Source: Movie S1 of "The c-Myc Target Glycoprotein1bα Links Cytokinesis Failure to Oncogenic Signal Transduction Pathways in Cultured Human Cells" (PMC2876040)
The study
The authors ask whether the level of GpIbα, a membrane glycoprotein subunit of the von Willebrand factor receptor and a target of the transcription factor c-Myc, affects cell division in cultured human cells. They use human foreskin fibroblasts immortalised with telomerase (HFF-hTERT), carrying an empty vector, p53 knockdown, GpIbα overexpression, or both, as well as cancer cell lines.

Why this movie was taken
It is one example from a live-cell series in which dividing HFF-hTERT cells of these four types were followed. The caption does not say which line is shown; from where the text cites the movie, it is probably HFF-hTERT with p53 knockdown plus GpIbα overexpression, but this is unsure. It is a single panel of transmitted-light differential interference contrast (DIC) microscopy, with no fluorescent marker, so DNA and specific proteins are not labelled. Cells were kept at 37°C on a glass-bottom dish. A white scale bar is at upper left, but its length is not given. No clock is printed, and the frame interval and total duration are not stated.

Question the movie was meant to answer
How does this cell go through division, and what is the outcome?

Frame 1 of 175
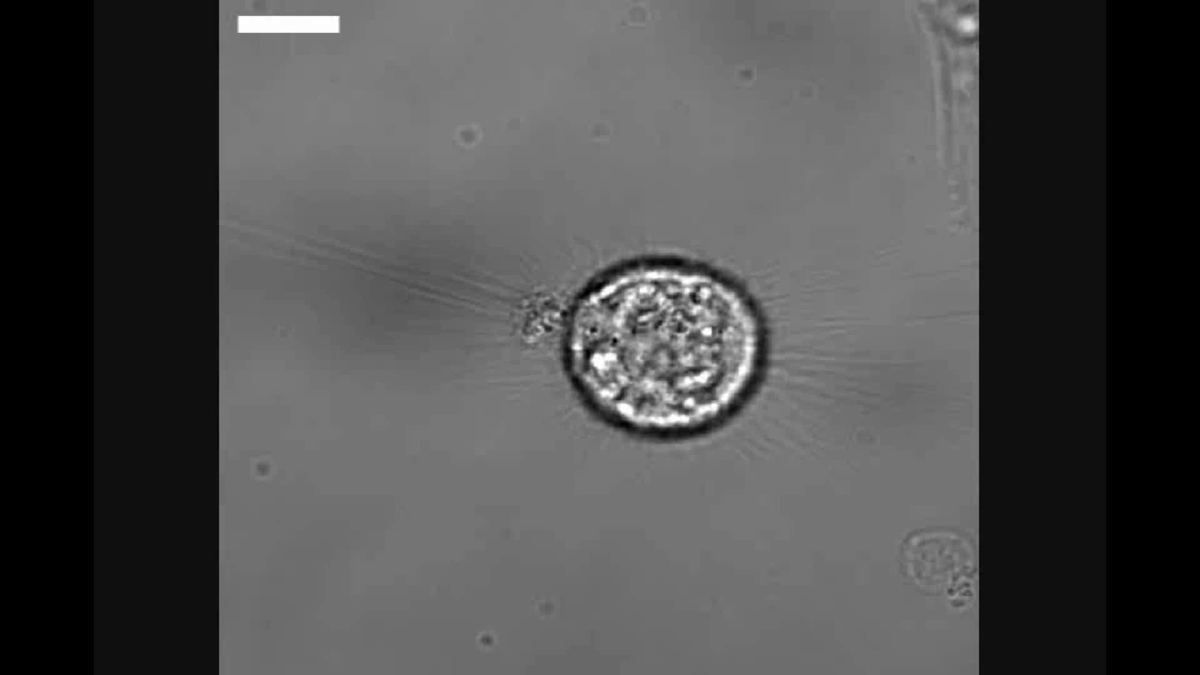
The fibroblast has let go of most of its spread footprint and rounded up for mitosis. Interphase fibroblasts lie flat and elongated. In other cultured cells, mitotic entry dismantles focal adhesions while RhoA-driven actomyosin stiffens the cortex and osmotic pressure swells the cell, giving the spindle room to assemble. Here the thick, refractile outline fits a tall, nearly spherical body, and fine retraction fibres fan out from it, longest on two opposite sides. These membrane tethers, normally actin-filled, mark where the cell was attached; they probably record a bipolar spread shape, and in other cells they help orient the spindle.

Normally, chromosomes align and separate, then an actomyosin ring at the equator cleaves the cell and the daughters respread along the fibres. The experiment asks whether excess GpIbα, here probably combined with p53 loss, disturbs this sequence, for instance by making cleavage fail and leaving one tetraploid cell.

The cell shows no furrow or polar elongation, so it has not visibly begun cytokinesis. Its cytoplasm is crowded with granules and vesicles, and without a DNA label I cannot identify a metaphase plate; prometaphase or metaphase is likely. The granular clump against one side could be a shed fragment or debris.

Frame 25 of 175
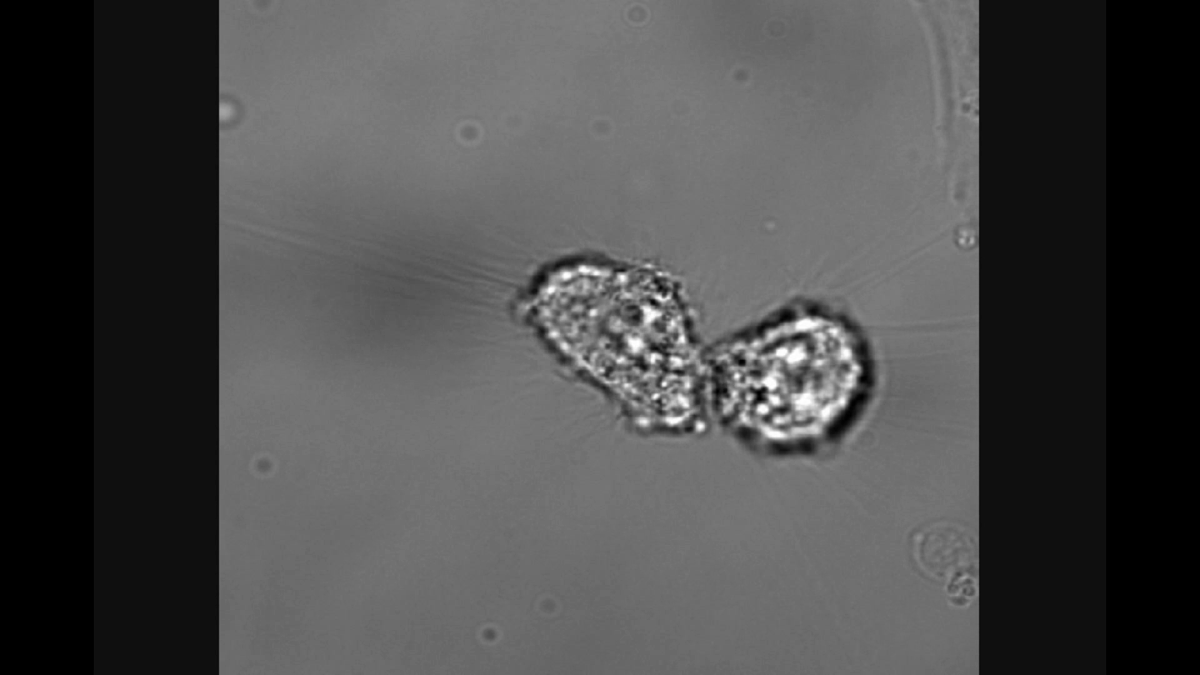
The cell has entered cytokinesis: it is now two bodies of nearly equal projected area, so cleavage is well advanced. The movie shows a few separate images, each held, and only one lies between the start and this one. In it the cell is still rounded, bulging slightly toward one bundle of retraction fibres, with no equatorial furrow. Anaphase and furrowing therefore happened between two consecutive images, and their speed cannot be read. In other animal cells, the anaphase spindle switches on RhoA at the equator and an actomyosin ring constricts.

The daughters lie roughly along the long fibre axis, which supports the idea that the old attachments oriented the spindle. They meet along a short face, a little over half a daughter's width, and a pale cleft splits most of it. One daughter is elongated and less refractile, perhaps lower on the dish, while the other is still round. Their knobbly edges suggest cortical blebbing, common as polar cortex relaxes.

Furrow ingression therefore works here, but DIC cannot show a midbody or whether cytoplasm still connects the two, so regression remains possible. The granular clump seems to have merged with the bulging edge, so it was probably cell cytoplasm, not debris.

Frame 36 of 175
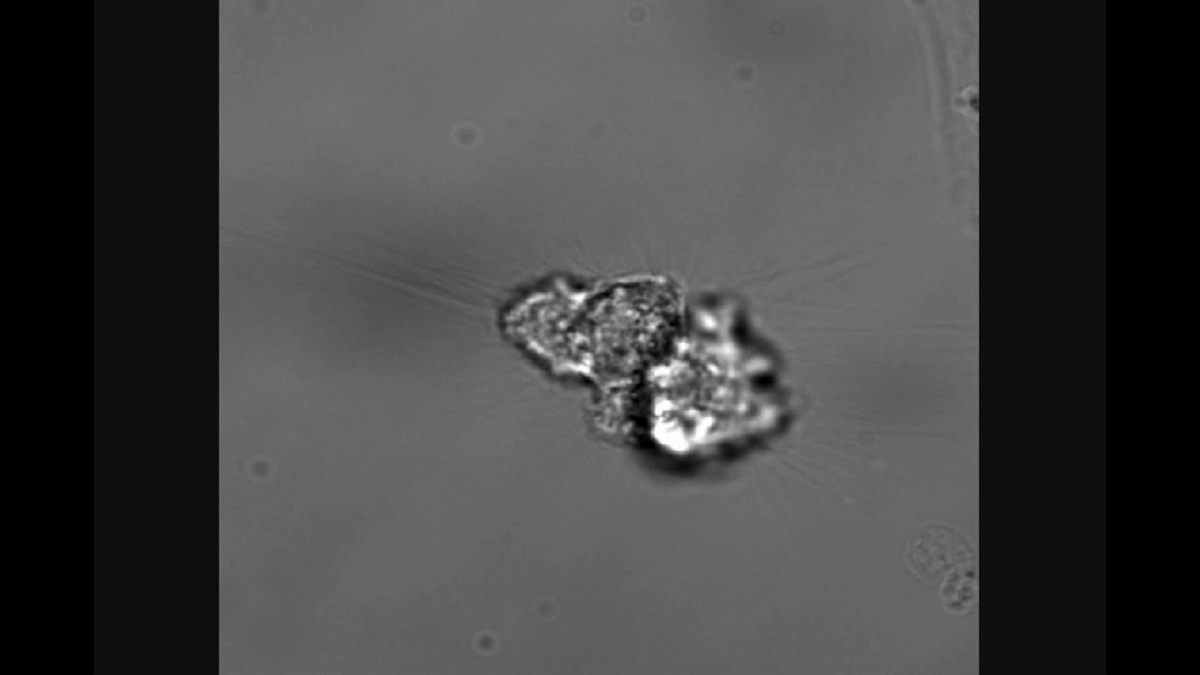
The daughters have been drawn back against each other instead of moving apart and respreading, so this division is becoming unstable at its last step. This happened between one held image and the next: the rounder daughter has moved in toward its sister, lengthening the bare gap crossed by its retraction fibres. It is now blurred, highly refractile and coarsely lobed, which suggests that it has lifted off the dish and is blebbing strongly. The other daughter has also broken into lobes.

Blebs form where cortical tension pushes cytoplasm through weakly anchored membrane. In other cells, unequal pressure between the two halves can destabilise the furrow, and human cells lacking the membrane–cortex linkers CLIC1 and CLIC4 combine excess polar blebbing with late furrow regression (PMC6933522). Something similar could be happening here, but the blebbing could equally be a consequence.

The short contact between the daughters is no longer visible, but a sharp dark boundary remains between the bodies. It could be an intact furrow seen under overlapping daughters, or only a step in height, so regression is possible but not shown.

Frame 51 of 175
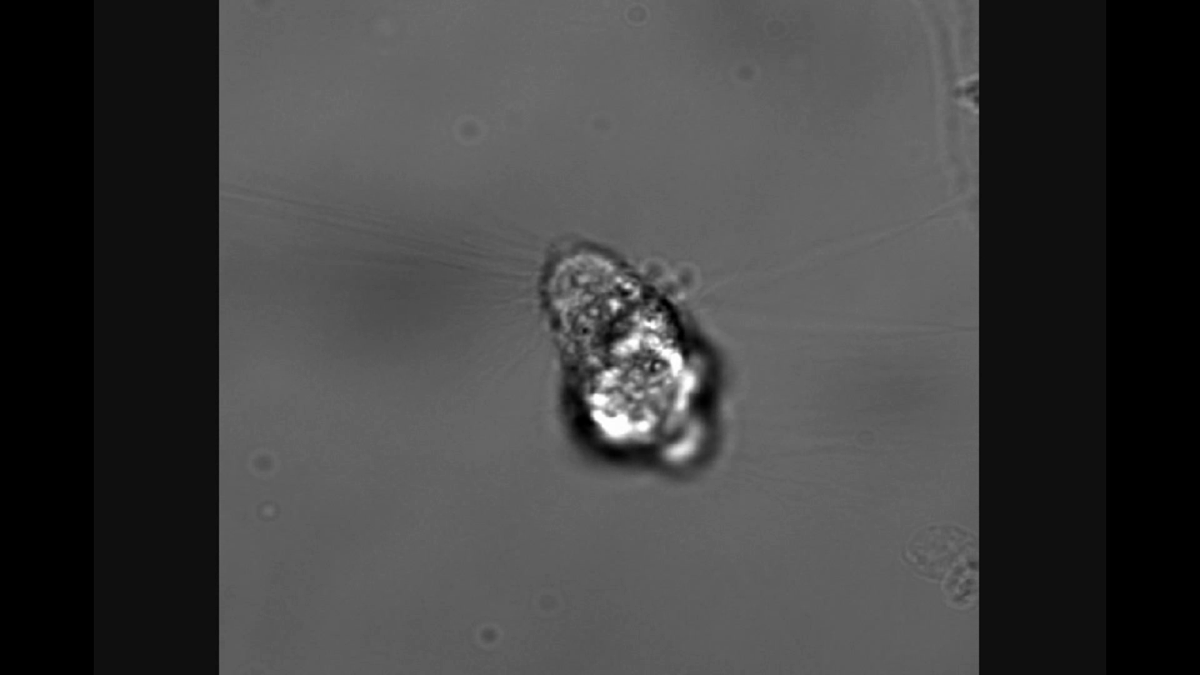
The two daughters have collapsed into one compact mass, which makes furrow regression more likely. Since the previous image both have drawn inward: the less refractile daughter has given up the pointed end it held against the long fibre bundle, and its sister has retreated further. Retraction fibres now cross wider bare gaps on both sides, and a few on the sister's side look straight, as if under tension. The pair has also swung well away from the fibre axis, by very roughly half a right angle, so the old attachments no longer hold the two apart.

Contraction without renewed adhesion, perhaps pulling across a still-open bridge, would explain this. The outline is smoother and more continuous, with fewer coarse lobes, so blebbing has probably eased; a large lobe persists on the raised end, and small round blebs or vesicles sit beside a fibre base.

The sharp boundary between the bodies has become indistinct. However, the refractile part still lies out of focus above the other, so one daughter could simply be riding over its sister; fusion is not proven.

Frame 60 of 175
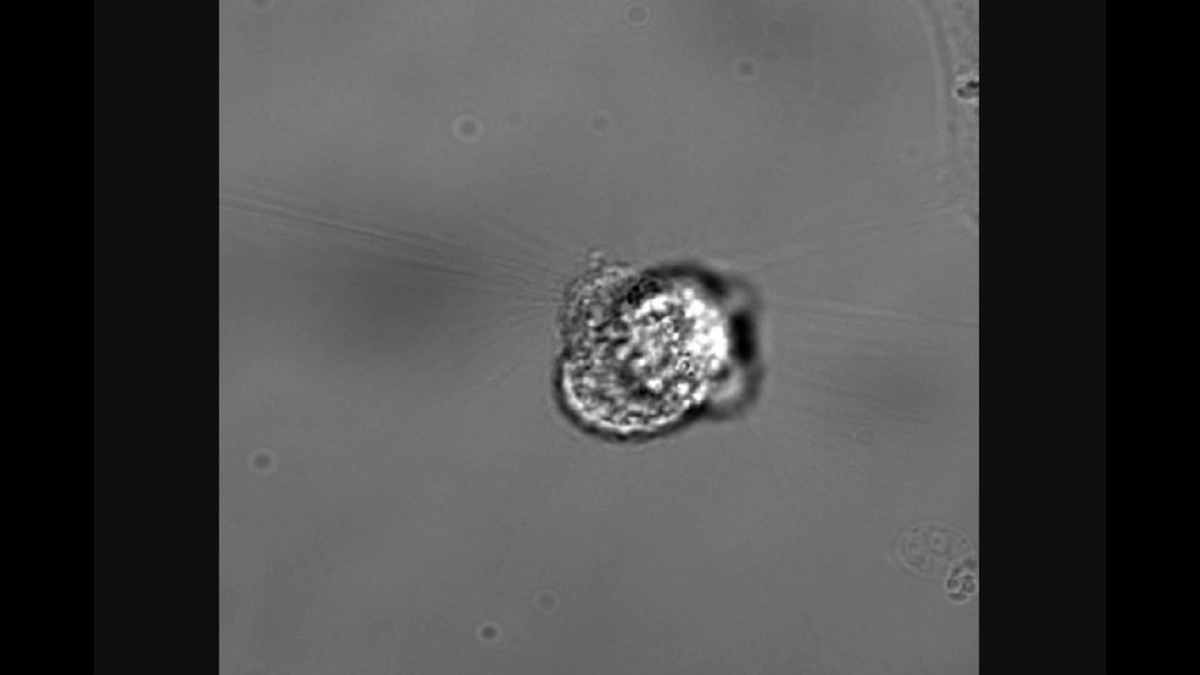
The pair has pulled into a nearly round body, as expected if cytoplasm has flowed back through an open bridge and cortical tension is now rounding up a single cell. The elongated outline of the previous frame is gone. One smooth, refractile edge now sweeps around much of the mass, and granular cytoplasm runs across its middle with no clear line dividing it into two equal bodies. This strengthens the case for furrow regression, though one daughter lying on top of the other could look similar.

The cortex has not fully settled. Blurred, raised lobes persist on the side away from the long fibre bundle, while the small round blebs beside the opposite fibre base are no longer visible and were probably retracted. Next to the long bundle, a lower, finely granular part with a knobbly margin stays near the dish. It could be the remnant of the less refractile daughter or the start of reattachment, but no spreading lamella is visible yet.

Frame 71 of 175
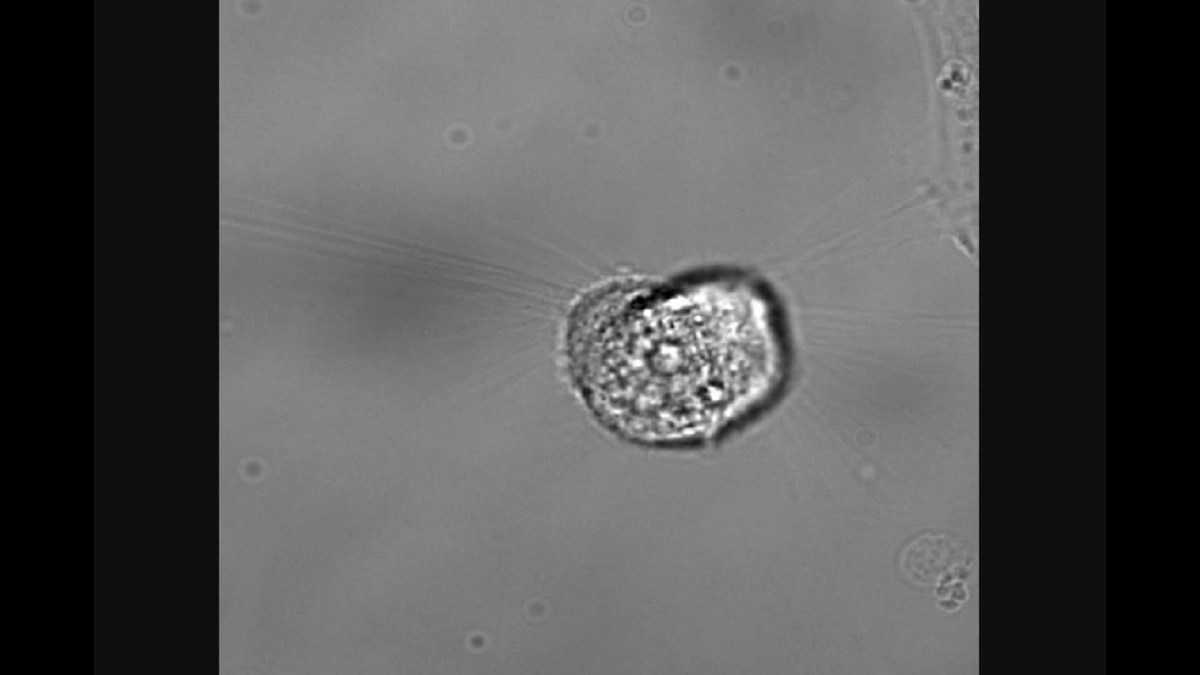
The cell's cortex is calming and the mass is settling back toward the dish as one body, as expected when mitotic contractility fades after a failed cleavage. The blurred, raised lobes on the side away from the long fibre bundle have been replaced by one smooth, refractile edge. That side has also pushed out toward its retraction fibres, so the body is somewhat broader and has partly reversed its earlier retreat. The low part beside the long bundle has lost its knobbly margin and gained a thin, finely textured rim, perhaps the first renewed adhesion, though no broad lamella has formed.

Granular cytoplasm now runs across the body without a dividing membrane, further favouring regression over two stacked daughters. Still, an indentation on one margin and a small notch opposite could mark the old furrow or the overlap of two cells. A round clearing near the centre may be a vacuole or a re-forming nucleus; DIC alone cannot tell, and two nuclei are not yet evident.

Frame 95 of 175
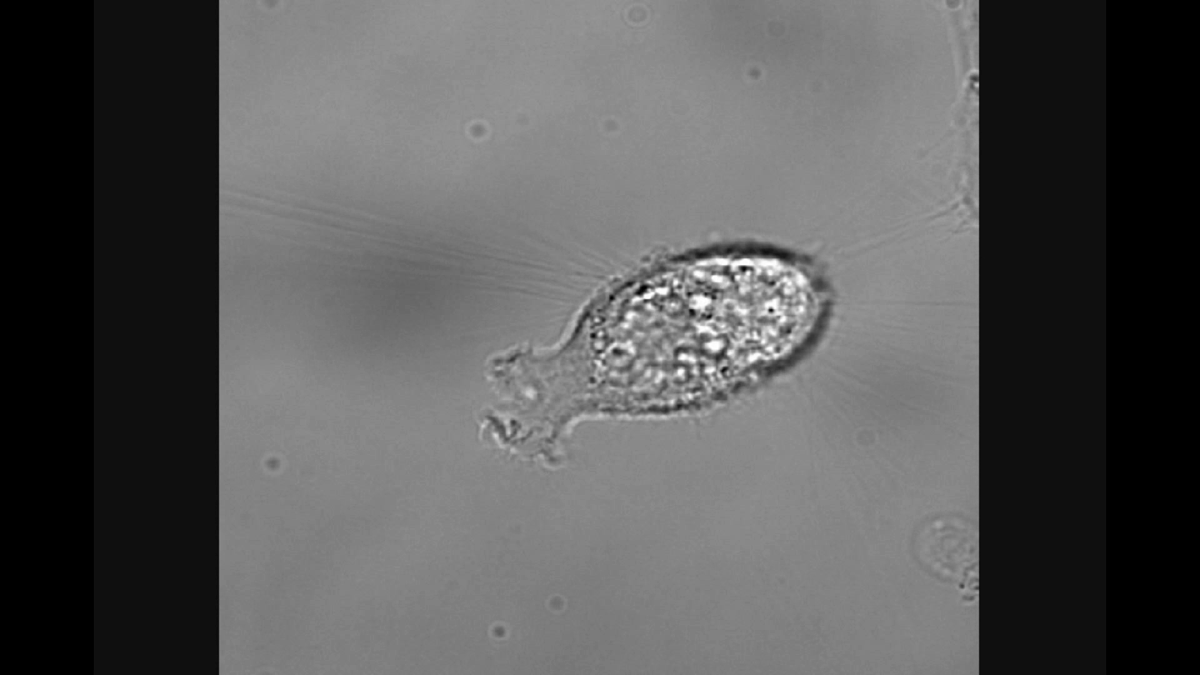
The cell is leaving its mitotic state and has begun to respread, pushing out a single broad lamella. The one image in between shows a smooth, longer oval with only small blebs at one end. From that end a thin, nearly granule-free sheet has now advanced and fanned into two ruffled corners; the images are too sparse to give its speed. In other fibroblasts, falling Cdk1 activity after mitosis lets Rac and Arp2/3-driven actin branching replace rounding contractility, with new adhesions anchoring the sheet. Upright, folded edges suggest that adhesion here is still patchy.

The lamella runs oblique to the long fibre bundle, so the cell is not simply retracing its old attachments. The opposite end remains tall and refractile.

The indentations that might have marked an old furrow have largely smoothed out, and one oval outline with one lamella encloses all the granular cytoplasm, so one cell, probably tetraploid, is now the best reading. Two nuclei still cannot be identified. The central clearing did not persist as a distinct structure, so it was probably a vacuole rather than a nucleus.

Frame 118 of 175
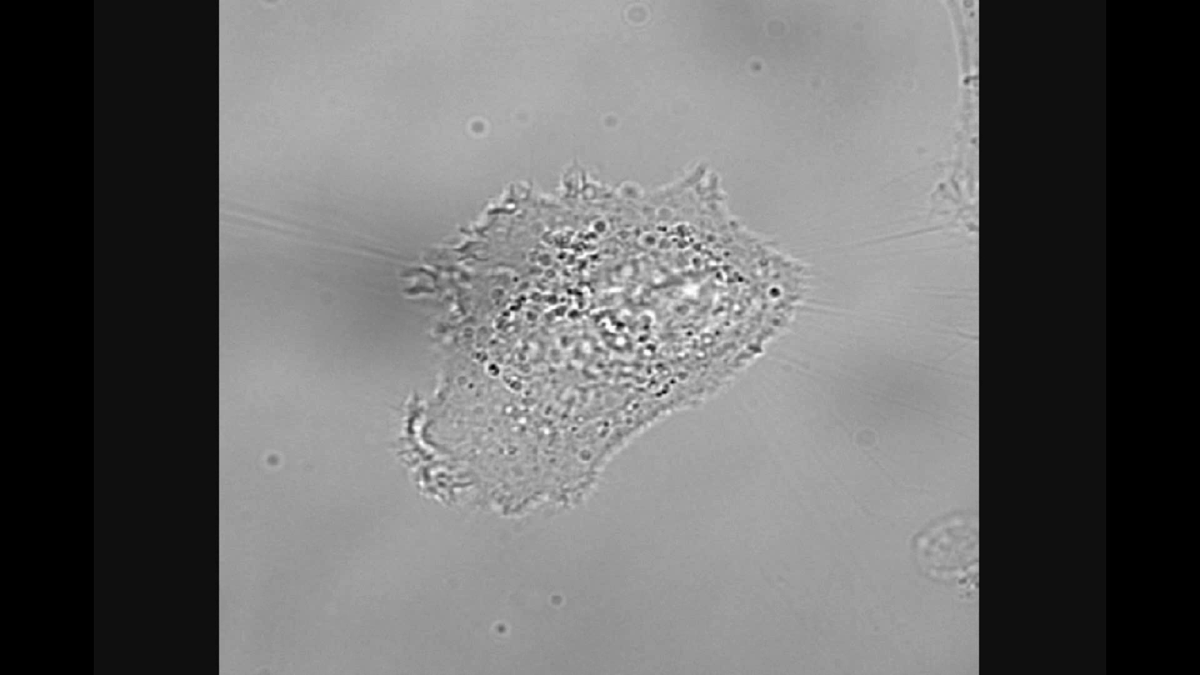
The cell has spread flat while staying together, as expected if cleavage failed. In the intermediate image the first lamella has widened and the opposite end is already lower; now that end's thick refractile rim has given way to thin cytoplasm, and ruffles and short spikes line much of the margin. Probably Rac-driven actin assembly now outweighs the fading mitotic contractility, while new adhesions hold the sheet down. A second ruffling front has grown toward the long fibre bundle, so old attachments may guide part of the respreading after all. The opposite end stays tapered against its fibres.

Two granule-poor areas begin to show in the thick centre, divided by a slanting row of dark granules. They could be two nuclei, but DIC cannot identify them.

The shared flat outline does not prove fusion. In the authors' example of successful cytokinesis (Movie S2), two daughters also flatten side by side as one granular mass, with little visible boundary, before they move apart. The earlier collapse to a nearly round body and the single lamella, not seen in that example, favour regression more than the flattening does.

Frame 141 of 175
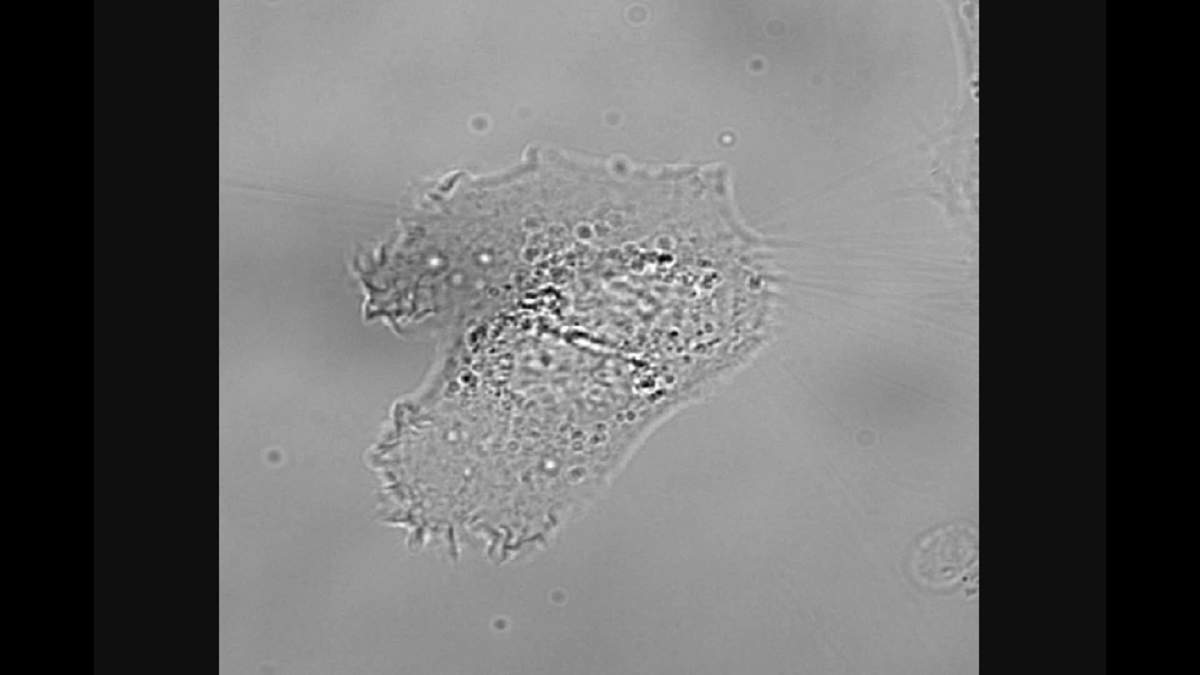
The cell keeps spreading together, its spread area growing by roughly a quarter, and the flattening makes possible signs of two nuclei clearer. Two oval, granule-poor areas lie side by side in the thick centre, with granules around them. The granule row between them is now a dark, narrow line. This is expected if each sister chromosome set rebuilt its own nucleus before the furrow regressed, and the line could be cytoplasm and organelles squeezed between the nuclei.

A boundary between two flattened daughters is a serious alternative. The line stops short of the outer margins, but granule clusters continue it toward the notch on one side and the concave edge on the other. In Movie S2, two true daughters pass through a similar stage, with a granule-poor oval each and a chain of granules and a thin line between. DNA and membrane labels would be needed to decide.

Both ruffling lamellae advance, one along the long fibre bundle, leaving a deeper notch between them. Smooth, concave edges between pointed corners suggest that actomyosin tension now pulls against firm adhesions, while the opposite tapered end draws in slightly.

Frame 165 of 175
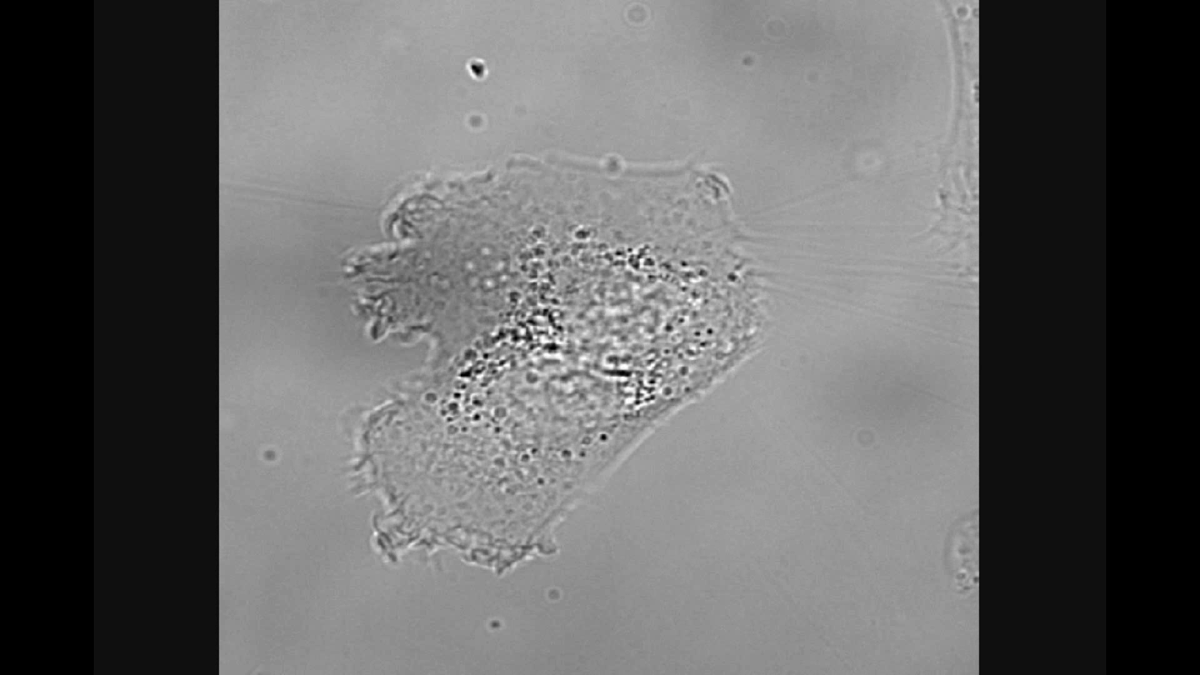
The cell is now consolidating rather than expanding: its spread area grows by only a few percent, and its edges turn over more than they advance. In the single intermediate image parts of the fronts are thin with fine spikes; now thicker ruffles fold along both. This suggests Rac-driven actin keeps pushing while many protrusions fail to attach and curl back. The notch between the fronts fills in slightly, and the side opposite it straightens into a taut edge, probably under actomyosin tension. The tapered end again withdraws a little along its fibres.

The two granule-poor ovals persist side by side with granules around both, which still fits two nuclei in shared cytoplasm. The line between them is crisp midway, then shorter and broken, with granules gathered at both ends. That could be a cleft between nuclei closing up, a boundary between daughters going out of focus, or a furrow remnant; DIC cannot separate these.

No new furrow appears and the two halves do not move apart, unlike the daughters in Movie S2, which separate after flattening. Continued cohesion makes a binucleate, tetraploid cell the probable outcome, though the time covered is unknown.

